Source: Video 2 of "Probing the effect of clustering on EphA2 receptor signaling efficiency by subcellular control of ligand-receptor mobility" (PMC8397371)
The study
The authors make micropatterned glass substrates that show a single living cell the same ligand, ephrinA1, in two forms side by side, and compare signalling from its receptor EphA2 at the two. In some circular spots ephrinA1 is on a fluid supported lipid membrane (mobile); in others it is fixed on a polymer (immobile). The area between carries RGD peptide, which lets cells attach and spread.

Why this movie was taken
It follows Grb2, a cytosolic adaptor protein that can be recruited to phosphorylated EphA2, in a live MDA-MB-231 human breast cancer cell transfected with Grb2-tdEos as it spreads. Single merged panel, TIRF microscopy, which shows the region next to the substrate. Colours are not stated; green is presumably Grb2-tdEos and red Alexa 680-labelled ephrinA1. The frames do not label which spots are mobile or immobile. The clock runs from 00:30 to 83:30, apparently min:s, consistent with 30 s per frame; some frames are repeated. No scale bar.

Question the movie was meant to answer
How are Grb2 and ephrinA1 distributed under the cell over time, and does this differ between spots?

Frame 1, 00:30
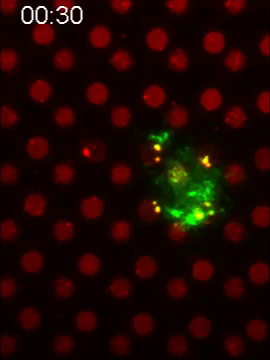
The system is the contact between an MDA-MB-231 cell and a surface imitating a neighbour's ephrinA1. Binding brings EphA2 receptors together so they phosphorylate one another on tyrosines. Grb2 can dock on these through its SH2 domain, linking receptors to pathways such as SOS-Ras. Integrins on the RGD between spots provide adhesion. On fluid membrane, receptors can drag bound ligand into large clusters; on polymer they must signal where the ligand is fixed. The experiment asks whether that freedom changes Grb2 recruitment.

Signalling is already under way at the first clock reading. Under the cell, several of the larger, smoother spots have lost most of their diffuse ephrinA1, now concentrated in compact clusters rich in Grb2, so these are probably the mobile ones. At the cell's flank the clusters sit on the cell-facing side, suggesting inward pulling, probably by actomyosin. A smaller spot beneath the cell keeps its ephrinA1 spread out, with Grb2 speckled across it, as expected for immobile ligand. Grb2 also forms bright patches on the RGD area, possibly at adhesions or where membrane lies close to the glass. One gathered spot away from the cell lacks Grb2, perhaps contacted by an untransfected cell.

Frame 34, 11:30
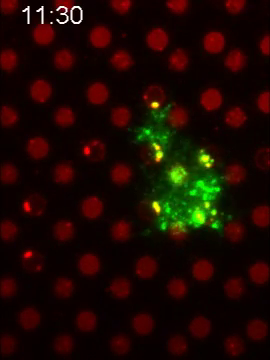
The cell is extending a protrusion over the RGD, and its EphA2 engages fresh ligand on arrival. The Grb2-marked edge advances past the upper flank, and between 08:00 and 10:00 it reaches a larger spot. Within about two minutes, ephrinA1 there has collected into a Grb2-rich cluster on the cell-facing rim, leaving the rest depleted. This strongly supports mobile ligand in the larger spots and inward transport, probably by actin flow. At the lower left flank, two clusters join into one elongated cluster as diffuse ligand falls further.

Beneath the cell, the smaller spot keeps its ephrinA1 spread out while Grb2 rises markedly across it. Immobile ligand therefore appears able to support recruitment without large-scale gathering, though closer membrane contact could add to the signal.

Two more distant larger spots gather ligand without Grb2, strengthening the case for untransfected neighbours. Grb2 patches on RGD become more punctate, possibly through adhesion remodelling or endocytosis.

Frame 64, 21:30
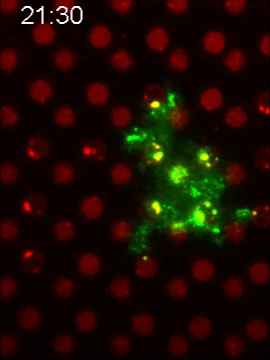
The cell is spreading outward through narrow protrusions over RGD, and each mobile ephrinA1 spot they reach starts a new EphA2 signalling site. One protrusion leaves the right flank at about 13:00 and reaches a larger spot by 15:00. A compact ephrinA1-Grb2 punctum forms on the cell-facing rim and persists as diffuse ligand falls. The lower left protrusion advances more slowly, and its first punctum appears on the next larger spot by 21:30. Repeated near-edge capture supports receptor-driven gathering, with inward pull probably from actin flow.

Beneath the cell, the smaller spot keeps both its spread-out ephrinA1 and its Grb2, so recruitment to apparently immobile ligand is sustained for at least ten minutes.

Grb2 patches on RGD under the body thin out while elongated ones brighten at the upper protrusion tips, which fits adhesion turnover towards advancing edges, though membrane-glass distance could contribute. Two more spots gather ligand without Grb2, probably under untransfected neighbours.

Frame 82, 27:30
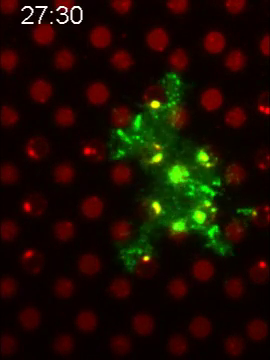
The cell keeps spreading along RGD while its EphA2 sites mature. A new protrusion leaves the lower right of the body from about 22:00, passing beside a smaller spot. At the lower left, the protrusion advances past the near rim of the larger spot. The ephrinA1-Grb2 punctum there brightens over about six minutes without moving inward, and diffuse ligand falls by nearly half. EphA2 is probably still trapping mobile ephrinA1 that diffuses in, with the corral edge stopping further inward transport.

At the smaller spot on the body's lower edge, Grb2 strengthens on the cell-facing part, while ephrinA1 stays spread across the far part. Immobile ligand thus appears to signal only where it is touched, without drawing in distant ligand. Grb2 stays high at the central smaller spot, but only sparse speckles appear on peripheral ones, so contact or receptor supply may limit recruitment.

In the upper left protrusion, broad Grb2 patches resolve by 25:30 into separate elongated ones pointing outward, as expected for adhesions maturing under actomyosin tension. A distant larger spot gathers ligand without Grb2 by 25:30, probably under another untransfected neighbour.

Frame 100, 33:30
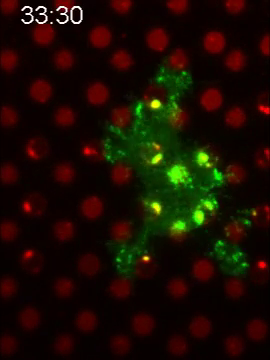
The cell keeps advancing several fronts while turning over many of its Grb2 patches on RGD faster than its ligand-bound sites. At the upper left, the outermost elongated patches break up as the edge moves outward with smaller, scattered puncta. The streak nearest the upper protrusion instead persists, lengthening outward by about 31:00 before thinning, so adhesions, if these are such, differ in lifetime. On the right flank, a band of patches shifts to the cell edge by about 30:30, then shrinks to a compact remnant. This fits older adhesions disassembling as new ones form. The lower right protrusion widens into a punctate pad from 31:30, joined to the body by a faint neck that is probably thin or lifted off the glass.

By contrast, the ephrinA1-Grb2 clusters under the body stay in place, and small puncta in the lower right mobile spot coalesce into a second, Grb2-richer cluster. Sustained EphA2 phosphorylation probably retains Grb2 there, even if individual molecules exchange. The central smaller spot also keeps its Grb2, which becomes patchier along one side, suggesting uneven contact or signalling on immobile ligand.

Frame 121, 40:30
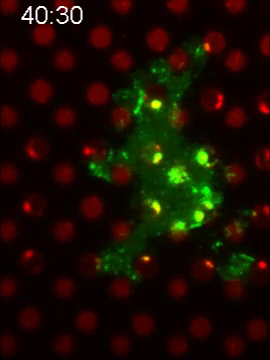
The cell is opening new EphA2 sites at three fronts while losing one on its right flank. A thin upper protrusion touches a larger spot at about 38:00, and a compact ephrinA1-Grb2 punctum sits on its near rim by 39:00. The lower left protrusion widens and forms another on the next larger spot by 40:30. That spot had already dimmed evenly, by about a third since the mid-twenties of minutes, with no cluster in view, so mobile ligand can apparently be lost without gathering. At the lower right, ephrinA1 with some Grb2 collects on the rim facing the protrusion's pad rather than the cell body. Gathering therefore seems directed by local pulling, probably each protrusion's own actin flow.

At the far right spot, the cell's rim punctum loses about half its Grb2 after 33:30 and some ephrinA1, while Grb2-free ephrinA1 grows brighter on the opposite side. A neighbour may be winning ligand there as this protrusion weakens. Another larger spot beside the upper flank gathers ligand by 37:00 on the side away from this cell, without Grb2, again suggesting an untransfected neighbour.

On RGD, the persistent upper left streak lengthens again, then thins as the edge spreads past it. Clusters under the body persist; Grb2 on the central smaller spot remains but is more mottled, perhaps from uneven contact or partial signal decline.

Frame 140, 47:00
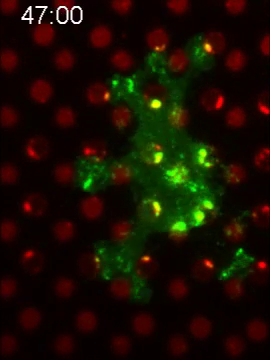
The cell is still recruiting new EphA2 sites through its protrusions, while one older cluster breaks apart. At the upper left, Grb2 patches move outward with the advancing edge, and by 45:00 an ephrinA1-Grb2 punctum forms on the near rim of a larger spot. Within two minutes its ephrinA1 roughly doubles while its Grb2 falls by about a third, as if ligand keeps accumulating while the adaptor partly dissociates. The upper protrusion starts another punctum at almost the same time, also by about 45:00.

On the right flank, a large Grb2-rich cluster splits into separate bodies between 42:30 and 44:00. Mobile clusters are therefore less fixed than they first appeared; shifting actin forces could have pulled this one apart. Farther out, the fading punctum on the right-hand spot continues to lose Grb2.

Grb2 speckles spread over the smaller spot beneath the left protrusion as it widens, without ephrinA1 gathering, again consistent with immobile ligand. The central smaller spot keeps most of its Grb2.

On RGD, the upper left streak disperses, right-flank patches thin to puncta and the lower right pad narrows, suggesting adhesion turnover and local retraction.

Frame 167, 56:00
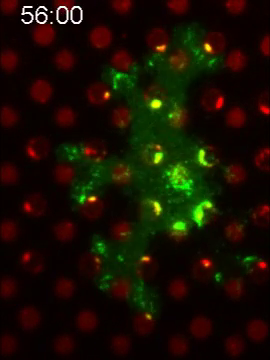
The cell keeps adding EphA2 sites at its protrusion tips while losing one distant foothold. The left protrusion reaches a larger spot by 50:00, where a tiny Grb2-rich punctum appears. By 53:00 its ephrinA1 has more than doubled while its Grb2 has dipped by about a quarter; Grb2 then climbs again and exceeds its first level by 56:00. The lower left tip starts another punctum by 54:30. Grb2 thus arrives with the earliest clusters visible here, falls behind as ligand is gathered, and can be recruited anew, perhaps as contact widens or more receptors become phosphorylated.

On the right flank, two Grb2-rich clusters join between 53:00 and 54:30, and the cluster that split earlier consolidates into a crescent along the cell-facing rim. Mobile assemblies can therefore fuse as well as break, probably as local actin forces shift.

The upper protrusions broaden over the smaller spot between them, which gains faint Grb2 without gathering ligand. At the central smaller spot, Grb2 coarsens and spills onto neighbouring RGD, so some signal I credited to immobile ligand may come from adhesions or close membrane contact.

The lower right pad thins and breaks into remnants by 56:00, suggesting retraction, while its neighbouring ephrinA1 clusters persist with little Grb2.

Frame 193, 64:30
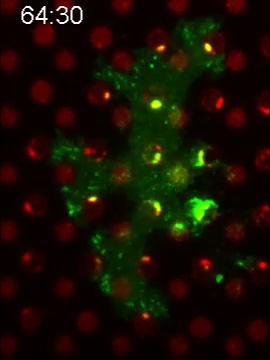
The cell is pulling in its right flank while spreading at its upper, left and lower fronts. From about 60:00 an indentation opens between the two right-flank clusters, and by 64:30 it reaches the central smaller spot. Both clusters stay put, so EphA2-ephrinA1 assemblies probably help hold membrane there as the edge withdraws.

The lower of these clusters brightens and widens in Grb2 beyond its ephrinA1, mostly between 63:00 and 64:30. Piled-up or closely pressed retracting membrane could explain this as well as new docking on EphA2.

At the central smaller spot, the surrounding RGD patches disperse and Grb2 falls to a weaker, more even signal over still-spread ephrinA1. I probably credited too much of the earlier Grb2 rise there to immobile ligand; adhesions or close contact likely contributed, although receptor signal may also have declined.

At the top, the protrusions broaden and their bright Grb2 patches break into scattered puncta, consistent with adhesion turnover during spreading.

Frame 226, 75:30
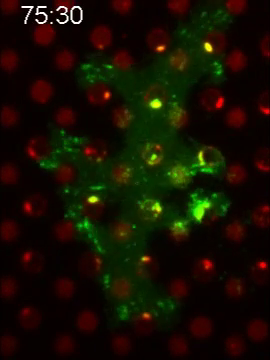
The cell is re-extending its right flank while withdrawing its last lower-right footholds. Outward-pointing Grb2 streaks, probably adhesions, form on RGD below the upper right cluster from about 66:00. By 75:30 faint Grb2 covers the rest of that mobile spot, so the retraction was local and temporary. The lower cluster's Grb2 mass shrinks, then membrane spreads again towards its far side, while the indentation between them persists.

Beneath the body, a mobile spot's crescent breaks up: from 70:00 Grb2-rich puncta appear away from it, and by 75:30 they ring much of the spot beside a compact remnant. The mobile spot above it loosens too, its brightest ephrinA1 falling by roughly a third since 60:00. Total ephrinA1 in both spots stays about constant, so ligand is being redistributed, with no sign of large-scale removal by endocytosis. In another cell of this study spreading on such spots, ligand under the body also forms rings while crescents at the edge stay compact. Inward pull has therefore probably weakened as the edge moves away.

The lower-right Grb2 remnants vanish by about 74:00, yet ephrinA1 clusters remain, perhaps held by receptor left in membrane fragments. Clusters lacking Grb2 therefore need not all mark untransfected neighbours, as I suggested.

The central smaller spot keeps speckled Grb2 over spread ephrinA1, so its decline has not continued to complete loss.

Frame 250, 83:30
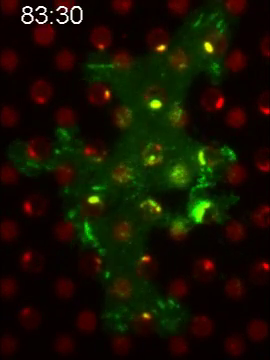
The cell is stabilising its right flank around two EphA2 sites while still probing outward elsewhere. The membrane beyond the lower cluster spreads until about 80:00, then narrows to a spike. Grb2 puncta extend towards each other along the RGD from both clusters and form a continuous bridge by 83:30, probably a membrane strand with new adhesions, enclosing a gap that the cell has not refilled.

Beneath the body, the puncta that had ringed the mobile spot rearrange into an arc along its rim by 79:30. Its ephrinA1 does not become compact again: the brightest part keeps dimming while the spot's total holds steady. The loosening therefore lasts, and rearrangement within the spot explains it better than endocytosis.

The central smaller spot keeps speckled Grb2 within its outline while the RGD around it stays dim. This restores some support for recruitment to immobile ligand, without gathering.

The left protrusion passes around a larger spot whose ephrinA1 cluster remains Grb2-poor. Grb2 signal inside that spot is barely above background, far below the surrounding protrusion, so the membrane may be skirting the spot or held away from it rather than touching without recruiting. The upper protrusions' Grb2 patches resolve into outward-pointing streaks, as expected for adhesions under tension.

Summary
EphA2 binds surface ephrinA1, becomes phosphorylated and can dock Grb2, while integrins grip the intervening RGD. By 00:30, receptors had already gathered ephrinA1 in the larger, probably mobile spots into Grb2-rich clusters, while Grb2 speckled a smaller, probably immobile spot. The cell then spread by protrusions. At successive mobile spots, reached from about 08:00 to 54:30, ephrinA1 and Grb2 collected near the contacted rim within minutes, probably through receptor binding and inward actin flow. In several young clusters Grb2 fell behind as ligand accumulated, and in some it later climbed again. Most clusters persisted, but one faded at the far right (33:30-56:00), and others split (42:30-44:00) or fused (53:00-54:30). Two under the body loosened from about 60:00 to 70:00 onwards without regaining compactness, although total ligand in their spots held steady. Smaller spots kept their ephrinA1 spread out and gained Grb2 only where the cell covered them. Many Grb2 patches on RGD, probably adhesions since Grb2 can bind focal adhesion kinase (PMC4519918), turned over faster, moving to advancing edges as streaks and puncta. The right flank retracted from about 60:00, leaving membrane around two clusters, partly re-extended from about 66:00, and formed a bridge between them by 83:30. The upper, left and lower fronts continued spreading.

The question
The movie answers this partly. It shows clearly that distribution differs between spots: in larger spots ephrinA1 gathers, often at the contacted rim, with Grb2 concentrated on most clusters this cell formed, while smaller spots keep ephrinA1 spread out with speckled or patchy Grb2. Frames 27:30, 40:30 and 64:30 show both patterns; 83:30 shows speckled Grb2 persisting on smaller spots. It does not show that mobility raises Grb2 per receptor. At 27:30 the central smaller spot and many clusters all reach the display's maximum, so they cannot be ranked; receptors are unlabelled, contact and adhesions add signal, and spot identities are inferred.

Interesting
First, ephrinA1 clusters gathered before this cell arrived can stay Grb2-poor as its protrusion passes around them, as on the left at 83:30. Grb2 signal is nearly absent inside that spot, so another cell's membrane may occupy the ligand or this cell may not touch it; dephosphorylated EphA2 is also possible. The observation is fairly secure, the cause uncertain; label membranes and phospho-EphA2.

Second, ephrinA1 at the lower right gathered towards the protrusion's pad rather than the cell body (40:30), and the fading far right punctum lost ligand while the opposite side gained it. Both suggest that local actin flow, possibly from competing cells, sets direction. I am moderately confident, although neighbours are unseen. Image F-actin and inhibit Arp2/3 or myosin II during first contact.

Third, the right flank withdrew around two clusters that stayed put, with Grb2 far exceeding ephrinA1 around the lower one (64:30). EphA2-ephrinA1 may anchor membrane while signalling retraction nearby, but integrins could hold it and piled-up membrane could brighten Grb2. Confidence is low. Compare an SH2-dead Grb2 and a membrane marker, and cleave ephrinA1 from the surface during retraction.

